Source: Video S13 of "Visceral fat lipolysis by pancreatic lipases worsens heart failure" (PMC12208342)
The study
The authors ask how enzymes leaking from an injured pancreas act on nearby visceral fat, and whether this matters in heart failure, using mice, human tissue and cultured cells.

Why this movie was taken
It is the cell-culture model of pancreatic enzymes meeting fat cells. 3T3-L1 cells (mouse line) differentiated into adipocytes are exposed to porcine pancreatic lipase extract (PPLE, 0.5 mg/mL by the methods), which contains lipases, colipase, phospholipase A2 and amylase. Single merged panel: grey is bright field; green is LipidTOX Green, staining neutral lipid in lipid droplets; magenta is TO-PRO-3, a dye that enters cells whose membrane has become permeable. Live confocal imaging, 20x objective, one frame every 3 min. The printed clock (hours:minutes) runs from 00:00 to 07:00. No scale bar; the exact moment of PPLE addition is not stated.

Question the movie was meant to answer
Do the adipocytes' membrane integrity and lipid droplets change during exposure to PPLE, and if so when and in which cells?

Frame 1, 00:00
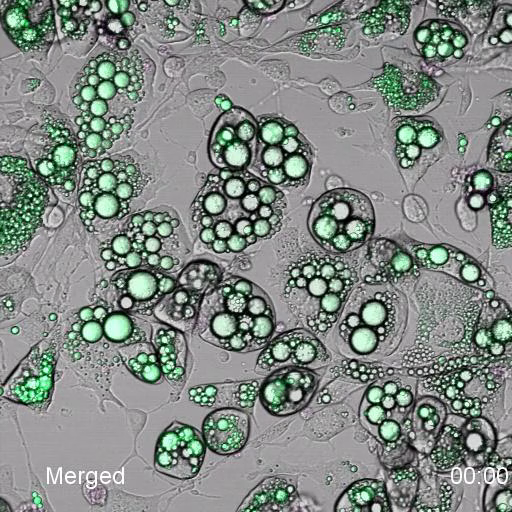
These 3T3-L1 adipocytes store triglyceride in lipid droplets, each an oil core under a phospholipid monolayer coated with proteins such as perilipin. Normally the cell's own lipases release fatty acids from these stores on hormonal demand, while the plasma membrane keeps outside enzymes away. The extract tests that barrier. Pancreatic lipase, helped by colipase, works at oil-water interfaces and so needs access to exposed fat, whereas phospholipase A2 can attack membrane phospholipids directly. The fatty acids and lysophospholipids they produce can themselves damage membranes, so injury and lipolysis could feed each other.

At the start of the clock the barrier looks largely intact. TO-PRO-3 is faint and confined to scattered patches, probably dead cells or debris, and lipid-laden cells show no strongly stained nuclei. LipidTOX marks well-defined droplets, and cells differ in maturity: some hold a few large droplets, others many small ones, and thin, spread cells with little lipid are probably poorly differentiated. Several adipocytes are already rounded with sharp outlines, which may reflect heavy lipid loading and loose attachment or early stress. Because the time of PPLE addition is unstated, this frame may not be a true pre-exposure baseline. Uneven LipidTOX brightness between droplets could reflect incomplete dye loading as much as lipid content.

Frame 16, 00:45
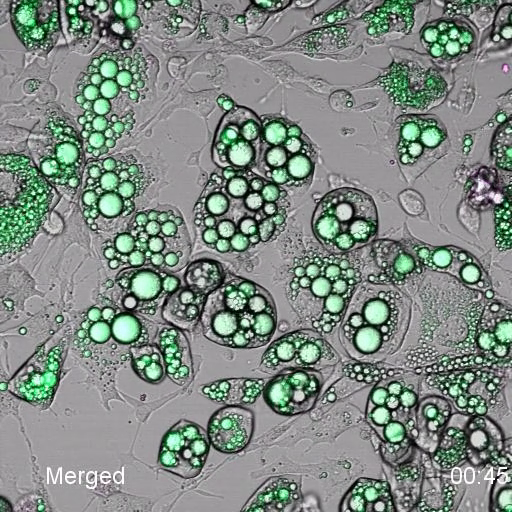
Lipase seems to reach fat first in one poorly protected cell or remnant near the edge of the group, which has only a trace of TO-PRO-3 in the debris beside it at 00:00. Its two droplets stay smooth until at least 00:36, roughen at 00:39 and have collapsed into a crumpled mass with little LipidTOX by 00:42 to 00:45, and only then does TO-PRO-3 rise there. Oil droplets do not normally crumple, so lipase has probably hydrolysed exposed triglyceride into fatty acids, which could form solid calcium soaps. That chemistry is not shown here, and droplet rupture is an alternative.

Most other adipocytes still exclude TO-PRO-3 and keep round droplets, so their membranes still appear to shield the fat. One droplet in an unstained, multi-droplet cell became angular by about 00:15, possibly an early local change. Between 00:21 and 00:24 the field shifts in a single step and several cells appear with their edges pulled in. The recording was probably interrupted there, perhaps to add reagent, so this retraction cannot be timed; some untreated cells in the companion control also round up. Brighter LipidTOX is dye loading rather than new fat, since untreated cells brighten too.

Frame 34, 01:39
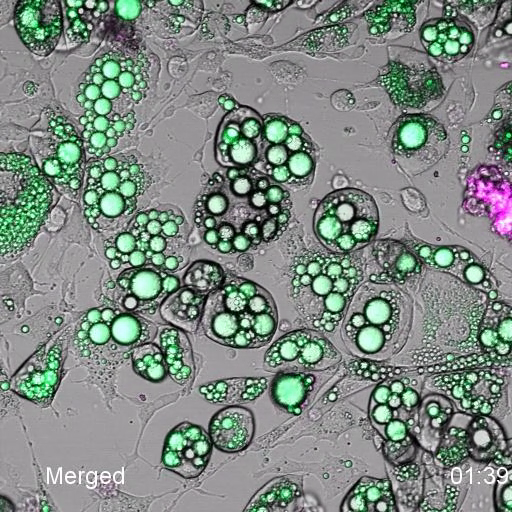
Membrane failure is now reaching adipocytes that still excluded TO-PRO-3 at 00:45, one cell or small cluster at a time. In a rounded adipocyte in the lower centre, TO-PRO-3 enters between 00:51 and 00:54 and strengthens by 01:03, and by about 01:21 its several droplets have become one large LipidTOX-bright droplet. Loss of the coat or phospholipid monolayer, perhaps through phospholipase A2, would let oil cores fuse. The stained spot then shrinks and fades, perhaps because the nucleus condenses and breaks up.

Beside the crumpled remnant, a thin cell takes up dye by 00:51. The neighbouring, finely droplet-filled adipocyte also stains by 00:51, pools its fat by 01:00 and becomes TO-PRO-3-positive material between 01:15 and 01:21. Here too the membrane opens first, and the fat changes within half an hour. Fatty acids and lysophospholipids released locally could spread injury this way, though shared exposure could too.

Permeabilisation does not always come first: a four-droplet adipocyte in the upper right merges its stores stepwise into one droplet between 01:21 and 01:33 without visible TO-PRO-3. The size suggests fusion rather than major lipid loss. Most other adipocytes still exclude the dye.

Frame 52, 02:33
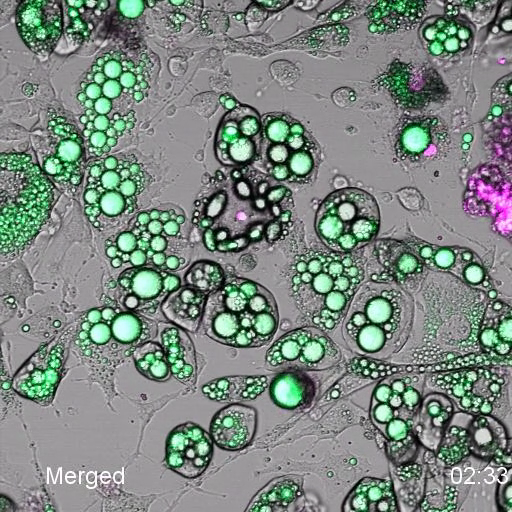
Adipocytes are now failing by at least two routes. In the central cell with a ring of droplets, the nucleus takes up a trace of TO-PRO-3 from about 01:39. Its droplets then stretch and become angular from 01:57 to 02:06, and by 02:15 the nucleus has shrunk to a compact, bright spot. Liquid oil should stay round, so lipase entering through the leaky membrane has probably coated the droplets with fatty acids or their calcium soaps, stiffening the surface.

The upper-right adipocyte that had already merged its fat takes up dye at about 02:06, loses its outline and condenses its nucleus by 02:24, yet its droplet stays round. Droplet fusion there was therefore an early sign of injury, and permeabilisation does not immediately deform the fat. The finely droplet-filled cell above it contracts, then stains by 02:33.

Both adipocytes touching the ring cell still exclude dye and keep round droplets, which argues against simple contact spread; individual membrane resistance probably matters too.

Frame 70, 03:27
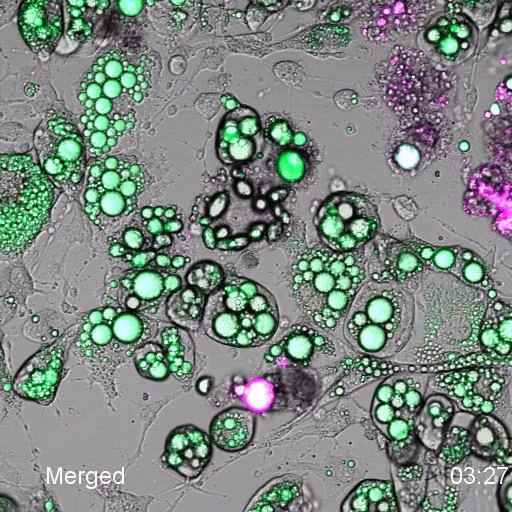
Hydrolysis now seems to be changing the fat itself and splitting droplets. The upper-right adipocyte's pooled droplet bulges at 02:36, dents along a line by 02:42, and by 03:00 a smooth, LipidTOX-bright drop has separated from a rough residue. The residue gains TO-PRO-3 by 03:09 to 03:15; the drop begins to gain it only around 03:21. A stiff skin of lipase products could have squeezed out oil not yet hydrolysed. In the lower-centre dead adipocyte, the large droplet also takes up TO-PRO-3 from about 02:42 and carries it strongly by 03:00, while finely droplet-filled cells in the upper right lose LipidTOX as dye spreads through their granular remains. Lipase-released fatty acids could bind this cationic dye, so here it no longer reports only nuclear entry.

Injury also recruits new cells. One ring-cell neighbour merges its main droplets by 02:39 and starts to stain in the next frame, 02:42. Another, to the lower left, stains by 02:57 with its droplets still separate and later angular. These failures weaken my earlier argument against contact spread, although the sharply outlined neighbour still excludes dye. Above the dead cell, two droplets fuse by 02:51 but dye appears only around 03:24, so here fusion clearly comes first.

Nuclear staining is brief: the ring cell's has gone by 02:42, perhaps through DNA breakdown, so dye-negative remnants are not necessarily alive.

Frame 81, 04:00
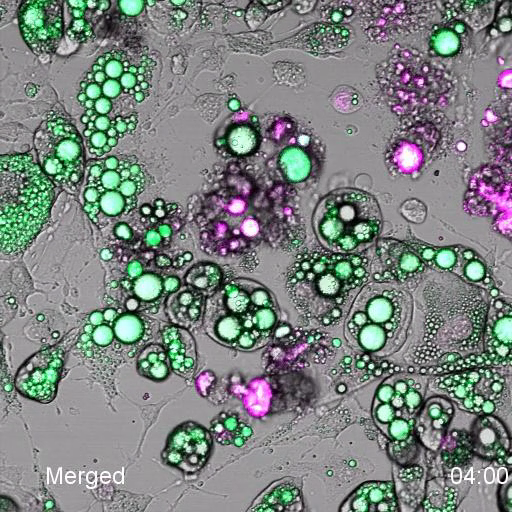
Stored fat can convert in an abrupt burst after a lag that differs between cells. The ring cell, leaky since about 01:39, kept its angular droplets for over an hour. From 03:30 to 03:48 they collapse and take up TO-PRO-3, starting on the side toward the upper right and crossing the cell, leaving granular material and a few round, strongly stained droplets. Lipase products probably build up at the droplet surface until it fails, exposing fresh oil. The adipocyte above the dead cell goes faster: its fused droplet is distorted and crumpled by 03:30 to 03:33, then loses LipidTOX and is TO-PRO-3-positive by 04:00. The smooth drop expelled in the upper right also converts, carrying strong dye by 03:33.

The sharply outlined neighbour finally gives way at 03:51, when its droplets merge, its outline balloons and dye appears beside the fat within one 3-minute step, so no order can be read there. A multi-droplet cell at the upper right merges its main droplets by 03:36 without visible dye.

Faint TO-PRO-3 also appears in a nearly fat-free cell and in the nucleus of a large, finely droplet-filled one, so a large fat store is not required for permeabilisation; phospholipase A2 or diffusing fatty acids could explain this. Many cells on the left still hold round droplets and exclude dye.

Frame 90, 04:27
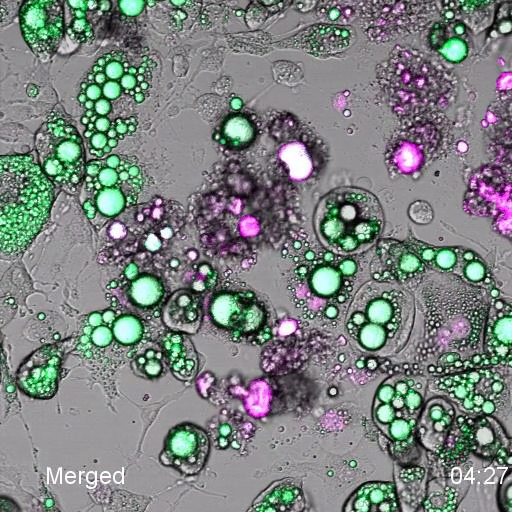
The interval from barrier loss to altered fat can be short. In the large rounded adipocyte below the ring cell, faint TO-PRO-3 appears along one side at 04:03 to 04:06 while its main droplets are still separate and the outline is failing. They become one by 04:09, and that droplet bulges at 04:24 and crumples on one side by 04:27, about 20 minutes against more than an hour in the ring cell. Here dye comes before fusion. Extract access or droplet coats probably differ between cells.

Beside the ring cell, an exposed droplet already dented at 04:00 takes up TO-PRO-3 progressively until 04:18 while its LipidTOX signal stays high. Its surface has probably stiffened with lipase products, and fatty acids may bind the dye before much neutral lipid is lost.

The opposite order also occurs: the rounded adipocyte at the lower left merges most of its fat by 04:24 without dye. Dye also marks another thin, nearly fat-free cell. In the large, finely droplet-filled cell, LipidTOX fades as the stained nucleus becomes lobed. Several left-hand adipocytes still exclude dye.

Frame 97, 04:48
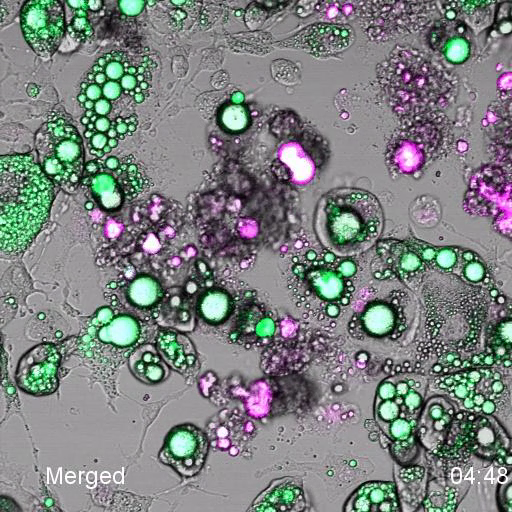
Droplet fusion and membrane failure now arrive nearly together as injury spreads. In the adipocyte below and right of the rounded cell, the main droplets merge at 04:30 and TO-PRO-3 becomes visible beside them between 04:30 and 04:33. The rounded cell pools most of its fat between 04:36 and 04:39, with a dye trace in the same frame. In a left-hand adipocyte the order is reversed: its nucleus shows a trace from about 04:30 and clear dye by 04:39, and its main droplets fuse only by 04:42; the product is misshapen by 04:45. Phospholipase A2 or fatty acids could weaken the plasma membrane and droplet coats in parallel. A nucleus out of focus could hide earlier leakage.

Once cells leak, the fat changes at different rates. Below the ring cell, the crumpled droplet splits by 04:30 into a smooth, round drop and a rough residue, probably as unhydrolysed oil escapes a stiff lipase-product skin. Next to the rounded cell, an adipocyte whose nucleus was stained at 04:27 loses that stain by about 04:36, and its large droplet deforms from 04:39. The left-hand cell's lower-left neighbour also begins fusing, still without dye.

A rounded, nearly fat-free cell stains faintly too, but the upper-left multi-droplet adipocyte remains unchanged.

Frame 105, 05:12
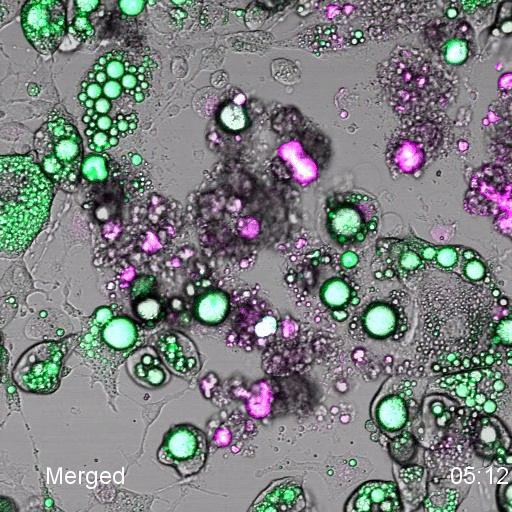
Hydrolysis keeps splitting droplets into altered and still-oily parts. In the left-hand adipocyte with the misshapen product, one lobe turns dark and granular from about 04:54 while the LipidTOX-bright lobe pulls away. Below the dead remains, a large round droplet pits by 05:00 to 05:03 and by 05:09 to 05:12 divides into a dim, rough portion and a smaller, smooth pale drop. Next to the rounded cell, the deformed droplet also frees a round drop by 05:06. Remaining oil is probably expelled as the lipase-product shell fails.

Two droplets show conversion in order: one in the centre gains TO-PRO-3 by 05:09 while keeping LipidTOX, whereas the older dumbbell-shaped one, already carrying both, now loses LipidTOX. Product build-up before triglyceride depletion would fit, though dye displacement could too. A tiny satellite droplet converts before its large partner, as expected for surface-limited attack.

The ballooned adipocyte's TO-PRO-3 trace strengthens from about 04:54 while its envelope is still visible, and the envelope fades by about 05:09 to 05:12, so the membrane leaks before it disappears. At the lower right, another cell fuses its main droplets by 05:12 without visible dye, while its neighbour becomes TO-PRO-3-positive granules. The upper-left multi-droplet adipocyte still resists.

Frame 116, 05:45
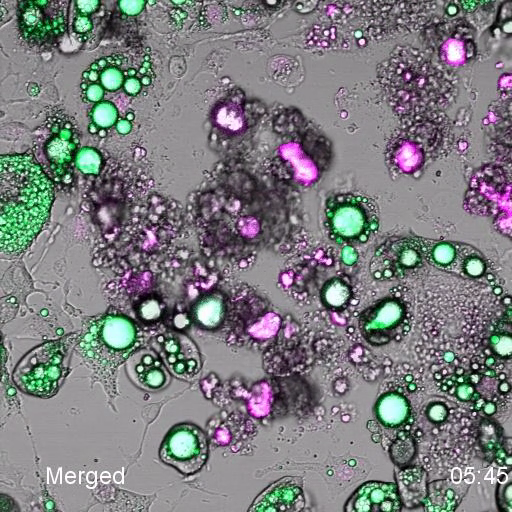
Even the most resistant adipocyte now fails, so its intact barrier delayed injury rather than preventing it. The upper-left multi-droplet cell starts pooling its fat around 05:30 to 05:33, and faint TO-PRO-3 appears between the droplets at 05:42 to 05:45, before pooling is complete. In a multi-droplet cell at the lower right, the main droplets had fused by 05:12 and dye appears from about 05:18. Coat or monolayer failure thus starts a few minutes before detectable permeabilisation in both.

In cells already open, the fat keeps converting. The drop in the upper-right cell that pooled its fat by 03:36 gains TO-PRO-3 and loses LipidTOX around its rim between 05:18 and 05:36, nearly two hours after fusion. Its large single surface may have slowed attack. Small satellites near the centre again convert before their larger partner. Nearby, a droplet pits by 05:24, and its LipidTOX-bright oil draws into a teardrop inside a dark shell by 05:45, as if a stiff lipase-product crust confined the remaining liquid.

The large, finely droplet-filled cell at the left edge still excludes dye; of the paired cells at lower left, one may show a first trace by 05:45.

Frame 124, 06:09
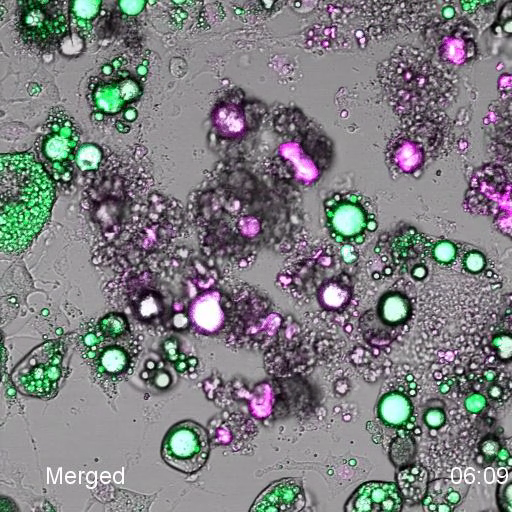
Lipase attack now appears to deform fat within minutes of a cell's failure. The upper-left adipocyte, which resisted until about 05:42, pools its main stores into one droplet by 05:57. That droplet roughens by 06:06 and by 06:09 divides into a textured, LipidTOX-bright part and a paler, smoother one. At the lower left, a large droplet dents at 05:57, splits by 06:00 and separates into a crumpled remnant and a round drop. A lipase-product skin is probably buckling and expelling liquid oil. The teardrop oil likewise rounds up beside its dark shell by 05:48, suggesting release from that crust.

The paired cells fail with their fat still divided: their sharp outlines fade between 05:51 and 05:57 and one shows faint TO-PRO-3 from about 05:51, yet at 06:09 most droplets remain separate. Membrane failure can therefore precede droplet fusion. A thin, fat-free cell just below them breaks into granules by 05:54 to 05:57 with no visible dye, so weak dye does not prove an intact barrier.

A central droplet gains strong TO-PRO-3 from about 05:54 while retaining LipidTOX, again fitting product accumulation before triglyceride depletion. The finely droplet-filled cell at the left edge still excludes dye.

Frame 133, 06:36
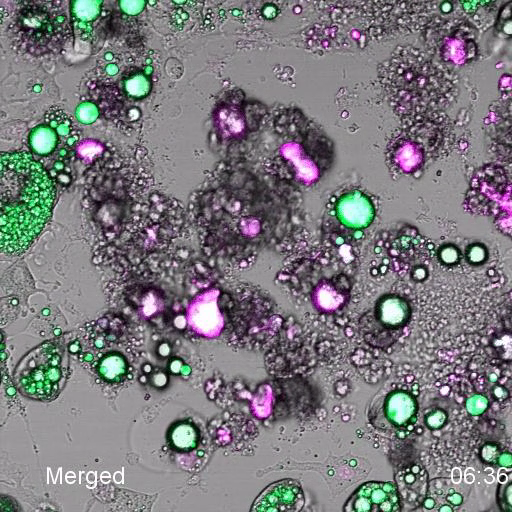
Droplets appear to separate into hydrolysed residue and still-liquid oil. In the upper-left adipocyte, the textured part of the split droplet extrudes a smooth, LipidTOX-bright drop between 06:12 and 06:18. The part left behind dims and is TO-PRO-3-positive granules by 06:36, while the expelled oil stays round and free of dye. Lipase products probably form a contracting or rupturing shell that squeezes out unhydrolysed triglyceride, so LipidTOX loss from one droplet partly reflects oil moving elsewhere, not only its hydrolysis.

Just below, a pitted droplet gains TO-PRO-3 by 06:18, caves into a half-moon by 06:24 and then loses much of its LipidTOX, again placing dye uptake before lipid loss.

The rounded lower-centre adipocyte, whose fat was pooled about two hours earlier, finally leaks at 06:27: its tight outline softens and faint TO-PRO-3 marks probable nuclear material beside the droplet. By 06:30 a thin membrane balloons outward, suggesting swelling and lysis. One of the paired cells merges several droplets between 06:12 and 06:21, after its outline had already faded, so here fusion follows barrier loss. The finely droplet-filled cell at the left edge still excludes dye.

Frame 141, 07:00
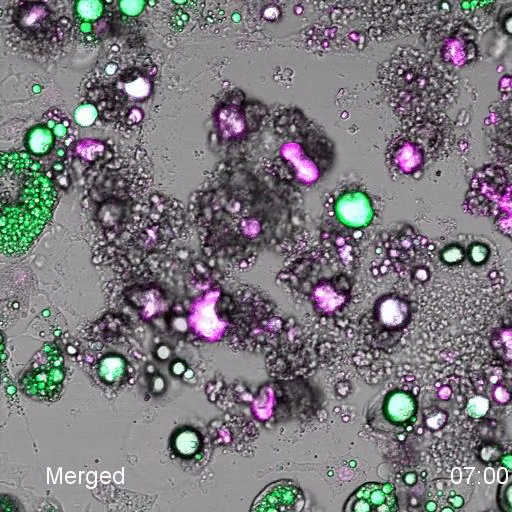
The oil freed from split droplets is now attacked in turn, so expulsion does not protect it. In the upper-left adipocyte, the paler, smooth part gains TO-PRO-3 between about 06:48 and 06:57 and flattens on one side, while the LipidTOX-bright drop extruded at 06:18 starts to gain dye only around 06:54 to 07:00 and stays nearly round. A large right-centre droplet also takes up dye from about 06:45, staying nearly round. Lipase products probably gather at each fresh oil surface before much triglyceride is lost.

The lower-left multi-droplet adipocyte shows faint TO-PRO-3 from 06:45 and loses its envelope by 06:51, yet its droplets stay separate. Fusion is therefore not required for permeabilisation. A thin, nearly fat-free cell above it stains faintly from 06:45. In the lysed lower-centre adipocyte, the probable nuclear stain disappears by 06:57 while the droplet stays round, so dye negativity again does not mean survival.

At 07:00 the finely droplet-filled left-edge cell and two outlined adipocytes at the bottom still exclude dye. Resistance thus varies widely, but without controls in this field, the extract's causal role remains inferred.

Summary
Adipocytes keep triglyceride behind two barriers, the plasma membrane and each droplet's phospholipid-protein coat, and both failed here cell by cell. At 00:00 most lipid-laden cells excluded TO-PRO-3. By 00:45 fat in one edge remnant had crumpled, and from about 00:51 previously dye-excluding adipocytes began to stain. The ring cell leaked from about 01:39, its droplets turned angular by 02:06 and became granular between 03:30 and 03:48. TO-PRO-3-marked area grew fastest from about 02:45 to 04:15, and LipidTOX-bright area fell from about 03:45 to roughly a quarter of its earlier extent by 07:00. The upper-left multi-droplet cell failed by 05:45.

Many cells pooled their fat close to the time they began to stain, some well before and some after. Exposed droplets then dented, split or became granular, often gaining TO-PRO-3 before losing LipidTOX. Pancreatic lipase probably hydrolyses the exposed surface, while phospholipase A2 and released fatty acids probably damage membranes and droplet coats, letting injury feed further lipolysis. Fatty acids were not measured, so this mechanism remains inferred.

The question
Yes, both change: the movie answers when and where clearly, but cause only partly. Permeabilisation is asynchronous, beginning in newly failing adipocytes at about 00:51 and becoming widespread between about 02:45 and 04:15, with further cells failing until 07:00. Nearly fat-free cells also stain (04:00, 04:27). Droplet changes include fusion before visible dye (upper right, 01:33, dye at 02:06), angular shapes (02:06), splitting (from 02:36), and granular, LipidTOX-poor remains (from 00:45). At 07:00 the finely droplet-filled left-edge cell and two outlined bottom adipocytes still exclude dye.

This field has no untreated cells, inhibitor or stated addition time, although an apparent break in recording at 00:21 to 00:24 may mark an addition. In the companion untreated movie dye does not rise and fat stays bright; with the lipase inhibitor orlistat few cells stain and LipidTOX persists. These comparisons support the extract and its lipase activity as causes, but each is a different single field. Transient nuclear staining and dye-positive fat also prevent TO-PRO-3 from simply counting dead cells.

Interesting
1. Droplet fusion and dye entry are not in a fixed order. Fusion leads by about half an hour in the upper right (01:33, dye 02:06) and above the dead cell (02:51, dye 03:24), and by two hours in the rounded lower-centre cell (04:24, dye 06:27); they coincide at 03:51 and 04:39; dye leads at 00:51, 04:03 and 04:36. With orlistat, cells stained at the start also pool their fat, which stays round and bright, so pooling probably does not need lipolysis. Coat failure and membrane failure may be parallel injuries. Imaging tagged perilipin, calcium and a membrane dye in z-stacks, with purified lipase or phospholipase A2, would test it.

2. Droplets gain TO-PRO-3 while retaining LipidTOX (04:18, 05:09, 06:57). Accumulated fatty acids may bind the cationic dye, making it an accidental hydrolysis marker. The sequence is clear, though bright overlap is saturated in the merge; the chemistry is a guess. Oil droplets with added fatty acid or lipase, but no cells or DNA, would test it.

3. Deformed droplets expel smooth oil (02:36 to 03:00, 04:30, 05:09, 06:12 to 06:18), and freed drops later convert (03:33, 06:57). A stiff product shell could first limit lipolysis, then renew oil surface by rupturing. Splitting is clear, the shell only probable. Raman imaging could map fatty acids and soaps, and varying calcium or albumin could alter shell formation.

